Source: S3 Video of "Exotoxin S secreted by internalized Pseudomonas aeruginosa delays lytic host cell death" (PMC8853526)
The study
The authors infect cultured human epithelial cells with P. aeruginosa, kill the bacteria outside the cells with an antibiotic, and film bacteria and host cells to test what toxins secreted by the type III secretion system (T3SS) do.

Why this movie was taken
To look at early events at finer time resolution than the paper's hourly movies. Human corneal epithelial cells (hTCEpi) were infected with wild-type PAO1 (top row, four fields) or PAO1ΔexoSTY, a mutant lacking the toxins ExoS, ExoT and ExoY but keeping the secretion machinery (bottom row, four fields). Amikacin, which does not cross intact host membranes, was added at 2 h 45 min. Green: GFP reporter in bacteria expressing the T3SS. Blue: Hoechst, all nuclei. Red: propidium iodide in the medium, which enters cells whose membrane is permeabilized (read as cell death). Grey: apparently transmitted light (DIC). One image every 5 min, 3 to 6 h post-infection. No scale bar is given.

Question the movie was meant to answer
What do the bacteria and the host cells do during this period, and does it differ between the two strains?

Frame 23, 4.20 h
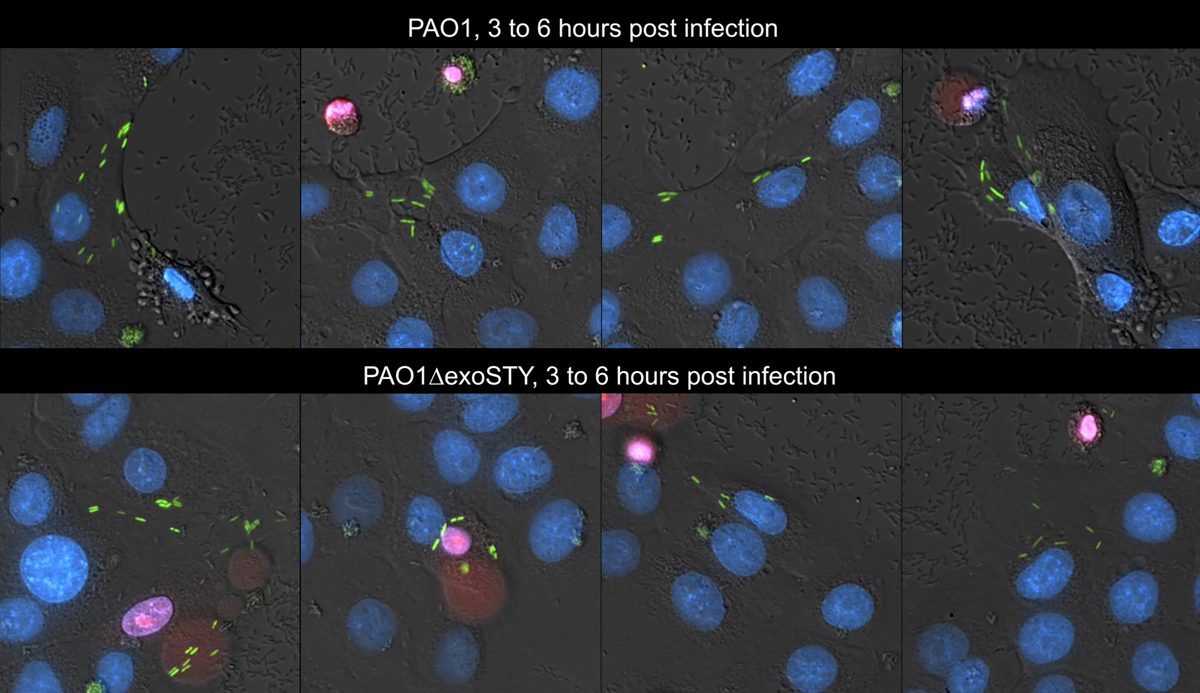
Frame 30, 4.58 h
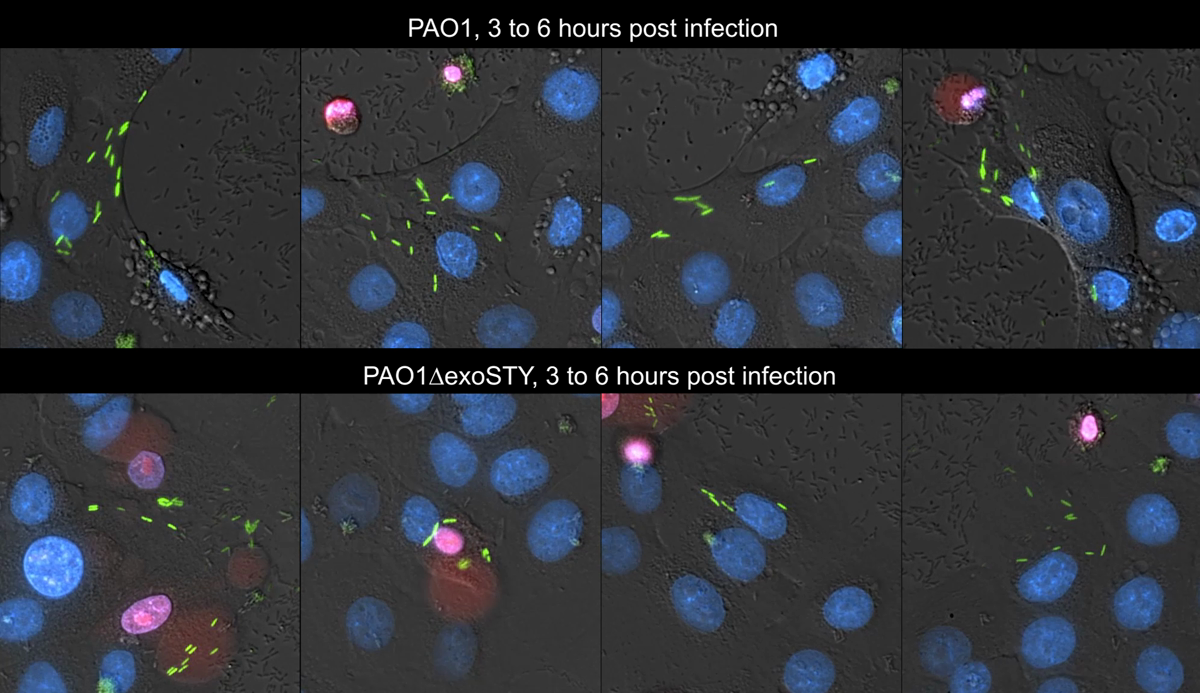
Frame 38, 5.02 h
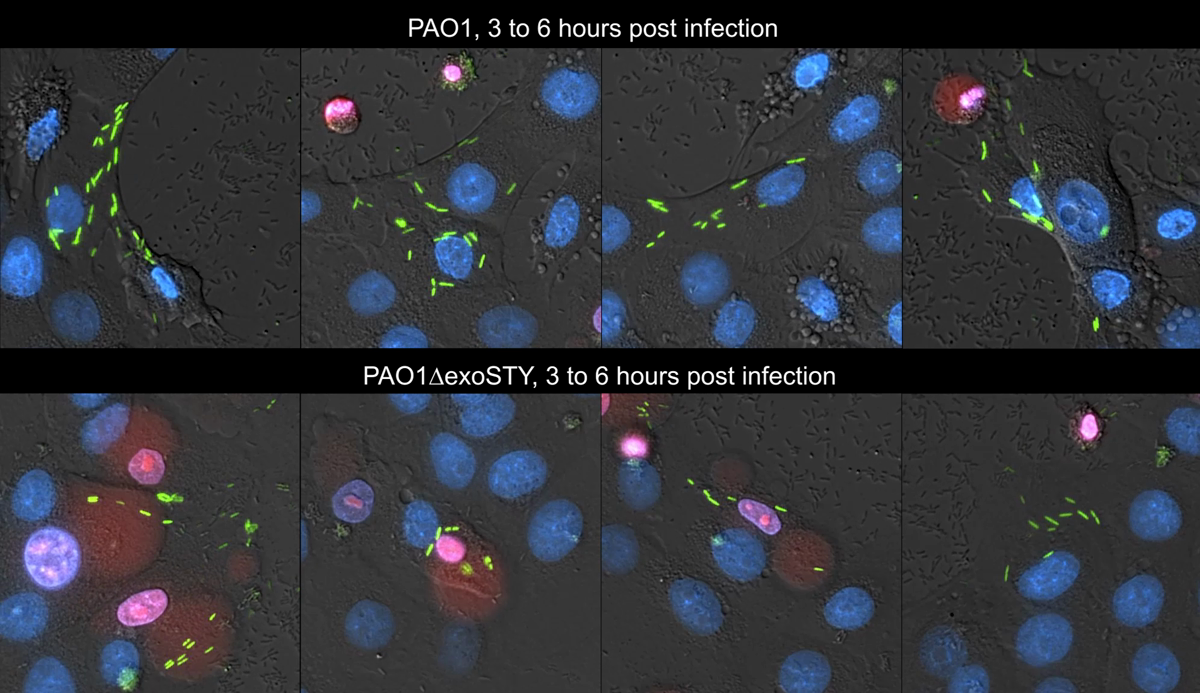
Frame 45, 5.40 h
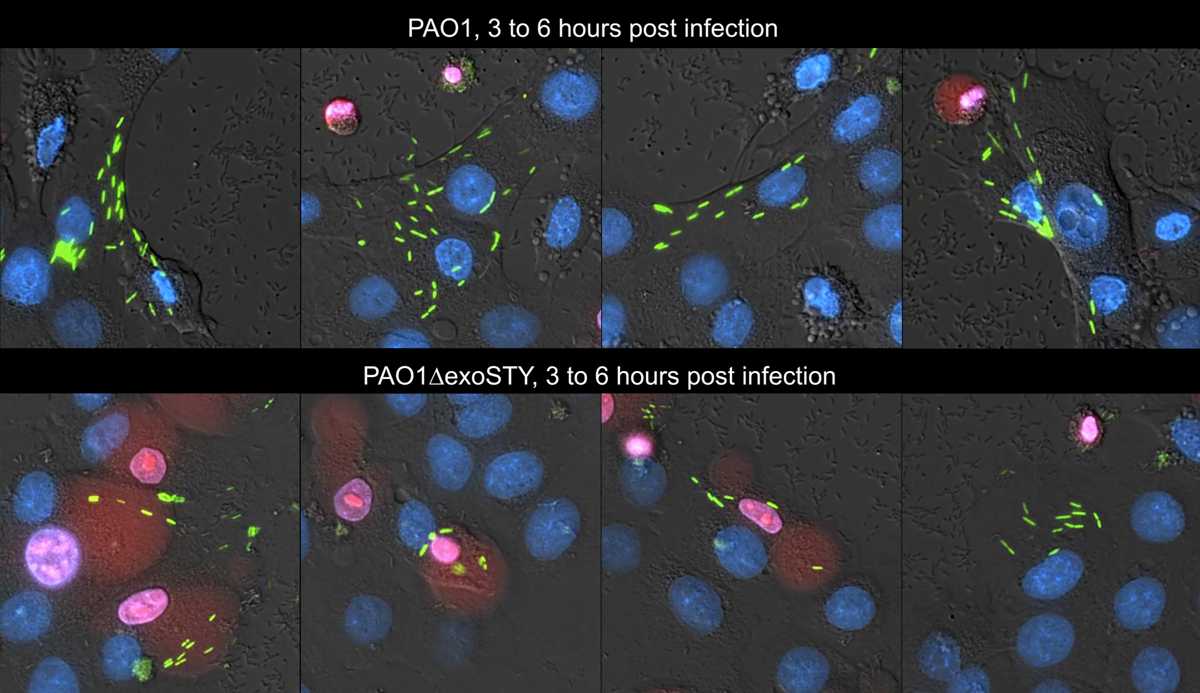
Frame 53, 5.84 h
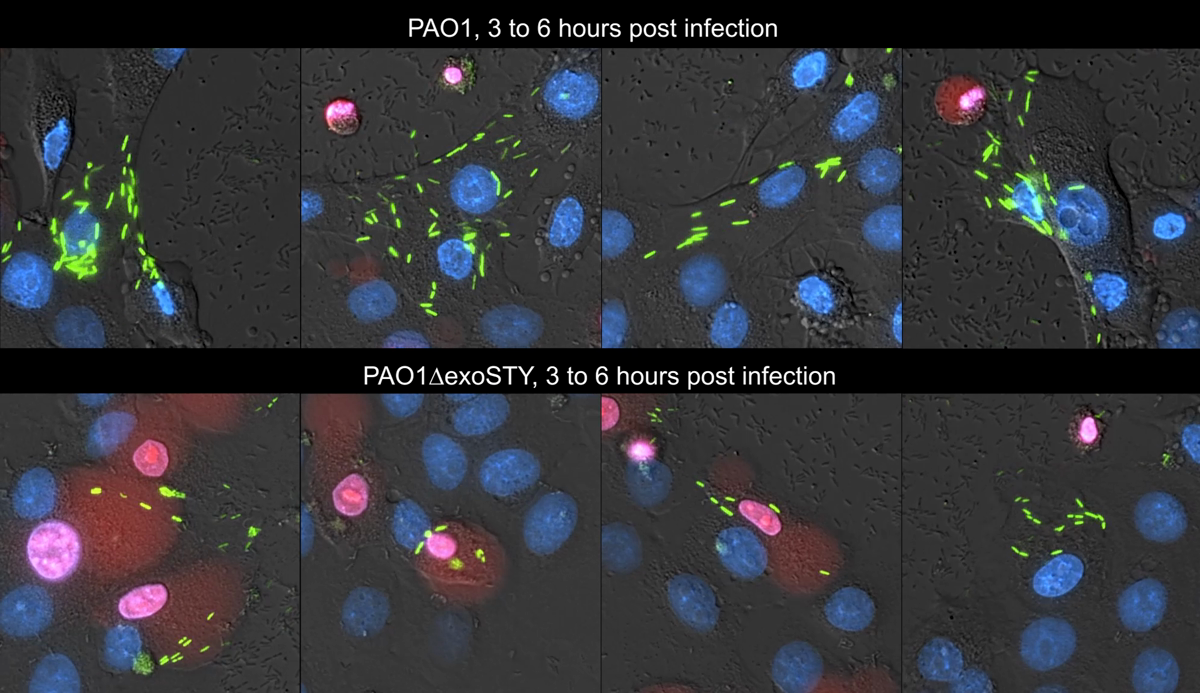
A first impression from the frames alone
PAO1 rods appear to enter an already blebbing cell through its narrow neck, possibly from a neighbour. Seen: at 3.00-3.8 h this cell has dense blebs, a compact nucleus and no clear GFP rods. Rods multiply along the adjoining curved margin, reach its upper neck by about 4.4-4.7 h, lie below its nucleus at 4.85 h and surround the nucleus by 5.3-6.0 h. Its nucleus excludes propidium throughout. Amikacin is present, so a route that keeps the rods inside host membrane is attractive. Inference: either rods pass between two cells through a sheltered contact or bridge, or the curved margin is a long process of the same cell. Reporter switch-on by dark rods already inside is a third option. The notes record rods in this cell but not how they got there.

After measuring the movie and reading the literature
Bacteria light up inside a blebbing cell
In one blistering human cell, bacteria that seemed to crawl in from a neighbour first appear as a faint patch that brightens in place, so they were probably already there and began to glow later, although the movie cannot show unlit bacteria.

The deciding tests, a constitutive bacterial label and a membrane label, cannot be run here. What follows concerns one cell.

The first reader saw rods appear in an already blebbing wild-type-infected cell and suspected passage from a neighbour through a narrow neck. The end state is real: blebbed and free of green rods at 3.0 h, many rods by 6.0 h, a nucleus that excludes propidium. The route is not supported.

I registered unique frames to the cell's nucleus, because the cell drifts and many frames are duplicates. Green does not arrive at 4.4-4.7 h. It emerges in the neck as a faint patch at about 3.76 h, stays in place, and resolves into rods by about 4.2 h. The uppermost rod then stays within five pixels while its peak rises about threefold. In all 12 unique frames from 3.82 to 4.85 h a rod-free gap of 19-45 pixels separates these rods from those on the margin, which were already much brighter. The groups approach each other only from 4.9 h.

A focus test gave a mixed answer. After 4.20 h the uppermost rod is as narrow as rods elsewhere while its integrated signal rises 3.5-fold, so that brightening is not focus. The earliest patch is broader than a rod, so defocus or an unresolved cluster may shape the onset. My first 36-fold figure was inflated by clipping.

The simplest account is that bacteria had invaded before filming and began expressing the secretion system 0.8-1 h later than those next door, whose rods also went from faint to bright. The reporter shows only expressing bacteria. Bistable expression, dark vacuolar bacteria and later cytoplasmic spread are established in this system. Prior presence is inferred: blebs hide dark rods in transmitted light.

It does not generalise. Of two blebbed wild-type cells seen to gain rods, one shows in-place brightening. The other, in field 4, shows one rod stepping along its edge from the border of the cell above, which could be passage or merely overlap. Three other blebbing cells gained no green by 6 h. Late passage of a few rods therefore stays possible at about 12%. The hourly movies cannot test it.

The paper describes S3 only generally; none of the seven figures opened shows it. The searches found no report of direct P. aeruginosa passage between epithelial cells, and this observation does not supply one. The first reader's third option, reporter switch-on, fits best, and it is ordinary.

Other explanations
1. Bright rods passing from the neighbour before 4.85 h: about 5%. Against: the gap, dim onset, fixed positions. For: both groups lie on one margin; 5-min sampling.
2. Dark or dim rods entering from the neighbour before 3.76 h, then switching on: about 7%. Not excluded without a constitutive label.
3. Focus change of rods already inside and already green: about 12%. For: early patch 4.8-6.6 px wide. Against: 3.5-fold brightening at constant narrow width after 4.20 h. It too needs no entry.
4. Margin and blebbing cell are one cell: about 5%. Against: margin rods range around the neighbour's nucleus, retraction fibres run over that area. No membrane label.
5. A few rods pass after 4.9 h, in addition to the main explanation: about 12%. For: gap 3-13 px then; in field 4 a rod steps (x,y) (71,102), (81,118), (83,133), (85,148), (86,159) along a blebbed cell's edge from below the cell above. Against: widefield overlap gives the same picture; the link to (51,70) in the upper cell is a larger, unproved jump.
6. Late scattered rods above or below the cell rather than inside: open.

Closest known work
Nearest opened: PMC8853526 (source). Same reporter and cells, gradual reporter brightening in infected cells (Fig 2A), switch-on after invasion when induced (Fig 9). Left as new: only a 5-min view of onset in one blebbing cell, no new principle.
PMC12339937 (opened, passages): detected vacuoles increase in the first hours under antibiotic, then bacteria reach and spread in the cytoplasm; inducible GFP, not this cell arrangement.
PMC9765609 (opened, passages): T3SS-on cytosolic and T3SS-off vacuolar bacteria coexist; hourly.
PMC5930308 (opened, passages): T3SS bistability and internalization.
PMC6703432 (opened, passages): pilus-driven movement inside cells, blebs with or without bacteria; no transfer in the passages read.
PMC2346716: tried, not available. PMC4786427: abstract only, trogocytosis transfer of Francisella and Salmonella between macrophages.

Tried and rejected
Gap by fixed-line split: invalid, redone. The 36-fold rise: clipping-inflated, replaced by unclipped values. Dark rods in the neck by transmitted light at 3.0-3.7 h: hidden by blebs, so absence is not evidence. Hourly movies as repeats: too coarse. Field 4 as a second in-place case: it shows a moving rod and counts against generality. Literature on transfer: no P. aeruginosa case found.

